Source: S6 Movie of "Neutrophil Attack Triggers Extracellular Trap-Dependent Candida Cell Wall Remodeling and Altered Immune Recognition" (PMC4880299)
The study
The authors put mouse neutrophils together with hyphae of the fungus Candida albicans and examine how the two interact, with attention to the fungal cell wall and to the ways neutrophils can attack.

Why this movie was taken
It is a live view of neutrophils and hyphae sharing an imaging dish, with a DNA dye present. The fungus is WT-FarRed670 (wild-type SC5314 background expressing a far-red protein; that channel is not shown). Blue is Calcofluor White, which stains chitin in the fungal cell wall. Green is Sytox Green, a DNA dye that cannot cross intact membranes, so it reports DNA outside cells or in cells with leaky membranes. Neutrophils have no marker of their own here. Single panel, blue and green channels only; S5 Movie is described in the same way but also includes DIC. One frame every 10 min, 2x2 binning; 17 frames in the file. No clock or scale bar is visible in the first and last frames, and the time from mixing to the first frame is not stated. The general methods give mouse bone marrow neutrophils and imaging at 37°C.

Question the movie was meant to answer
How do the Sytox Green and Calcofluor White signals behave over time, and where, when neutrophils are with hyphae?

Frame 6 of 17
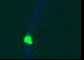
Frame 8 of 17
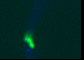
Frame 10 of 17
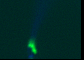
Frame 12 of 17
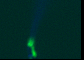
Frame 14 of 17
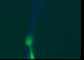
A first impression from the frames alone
DNA fixed to the hypha at one end is drawn over about 100 min into one unbroken strand that leaves the wall. The frames show a compact clump becoming a two-lobed band (frame 8), two lobes joined by a bridge (frame 12) and a long thin strand (frames 14-17). The upper body keeps step with the septum while the lower lobe moves past it, so this is extension and not drift. The last stretch is fairly straight and angles away from the hypha, as a fibre under tension between two attachments would. A NET is usually pictured as an outward-spreading cloud or mesh; here slow, one-directional pulling would shape the released DNA. The earlier notes place a dye-excluding, neutrophil-like cell withdrawing in the same direction in S5 Movie, so a live neutrophil towing chromatin is plausible, but that is inference. A torn nucleus or chromatin settling along an adjacent unstained structure also fits.

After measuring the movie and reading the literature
Exposed DNA drawn into a strand along hypha
In one filmed encounter, a clump of exposed DNA stays put on a fungal filament at one end while the other end extends over about 110 minutes into a thin strand, which lies along a second, unstained structure beside the filament rather than in open space; whether anything pulls it was not shown.

A neutrophil meeting a fungal filament can expose its DNA on it. The first reader proposed that here the DNA, fixed at one end, is pulled into a strand that leaves the fungal wall. This is one event in one field, and the pulling was not shown.

The lengthening is real. Using the bright Calcofluor band on the hypha as a landmark, the upper DNA body stays 11.7-12.9 px away in all 12 frames from 6 to 17, while the lower tip moves from 7 px short of the band to about 15 px beyond it. Drift would move both. The bulb advances (-5.7 px at frame 10, -0.4 at 13, +9.8 at 17), and the neck thins about tenfold but stays above noise. Progress pauses around frames 9-11. The frame edge cuts the tip from frame 12 and early green is saturated, so lengths and masses are bounds.

Its path needs correcting. S5 is the same field with DIC. It shows a second fibre-like structure beside the stained hypha, with no clear Calcofluor signal. In frame 17 the strand lies between the edges of this structure and runs roughly parallel to it, though parallelism fails in frame 15. It departs from the stained hypha but not into free medium, and straightness along a straight neighbour is no evidence of tension.

Was it towed? A granular cell sits wedged beside the clump in frames 2-6, then withdraws downward. Its DIC texture leaves rows 46-51 by frame 7 and the lowest rows by frame 12; the DNA tip enters the vacated space. That fits towing, but also a passive fill. Against towing, the bulb advances about 12 px more after frame 12 with no cell detectable in the field, and the constant tip-to-bend distance reflects a bend that stays after the cell has gone. A cell just outside the frame remains possible. I put drawing-out linked to the departing cell at about 40%, the nucleus of a dead stretched neutrophil at about 30% (S9 shows cells thinned along hyphae; neutrophils elongate along hyphae), and passive spreading at about 20%.

The source paper cites the movies only as rapid trap formation on hyphae. Fig 4 shows fixed webs. S3 Fig, which may show the strand, could not be opened. Of the papers opened, PMC5021349 is nearest; DNA strands and motile neutrophils lacking DNA are known. A wider field with a membrane label is needed.

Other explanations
1. Nucleus of a dead, leaky, stretched neutrophil, with the unstained line being part of a neutrophil flattened along the hypha (about 30%). For: the line has no clear Calcofluor signal in 6 of 6 frames sampled (within 1.8 levels of background, against about 20-41 above it on the hypha); the frame-17 strand lies inside it; a thin cell layer along and between hyphae is visible in S9; PMC5021349 reports neutrophils elongating along hyphae. Against: the line is present in frame 1, before any Sytox, and is long and straight like a hypha.
2. Passive spreading or squeezing of a decondensing clump in the closing gap (about 20%). For: the structures close as the cell leaves; extension continues with no cell detectable in the field; the upper body fades and blurs. Against: strongly one-directional, with a discrete moving bulb.
3. DNA left as a trail without sustained pull (about 5%). For: the tip occupies space the cell has vacated. Against: neck and upper body lose signal as the bulb advances.
4. Fungal DNA or leakage into a hyphal compartment (about 5% for the strand). For: faint green (about 8-19 levels) within the hyphal outline below the septum in frame 17. Against: the strand is displaced from that hypha.
5. Drift, focus or display artefact: excluded as the whole explanation by the septum reference. Focus changes, bleaching cannot be separated from loss out of field, and DIC edge halos occur (S10), so the neighbour line may be exaggerated; in frames 3-6 it bows around a cell, so it is physical.

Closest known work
Nearest paper opened: PMC5021349 (passages read): human neutrophils elongate and migrate along C. albicans biofilm hyphae; planktonic Candida elicits thin strands of citrullinated histone. Same: elongation along hyphae, strands. Different: no live stretching of one DNA mass in the passages read, and biofilm gives few NETs. What is left as new is only the time course of one anchored DNA mass becoming one strand between two structures.
PMC4880299 (source; passages read): same event, reported as ET deployment.
PMC12256248 (passages read): Sytox in neutrophil swarms on hyphae, measured as intensity over time.
PMC4981595 (review, passages read): neutrophils that expelled DNA can still migrate.
PMC4389265 (not opened, search abstract only): NETs anchored to the vessel wall via vWF.
PMC4529131 and PMC3622194 (Yipp 2012; Byrd 2013): close leads, not available to open.

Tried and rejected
Automatic tracing of the rightmost dark flank was too noisy. A piecewise outline fit gave a constant tip-bend offset, but the bend is static after about frame 7, so it was rejected as lock-step evidence. It was replaced by the DIC texture test, which times the cell's exit and speaks partly against towing. Total green as a conservation test was rejected for saturation and edge clipping. S9 and S10 cannot test repetition. S3 Fig could not be opened. Ten literature searches, limited to open titles and abstracts, found no report of a neutrophil drawing hypha-anchored DNA into a strand.

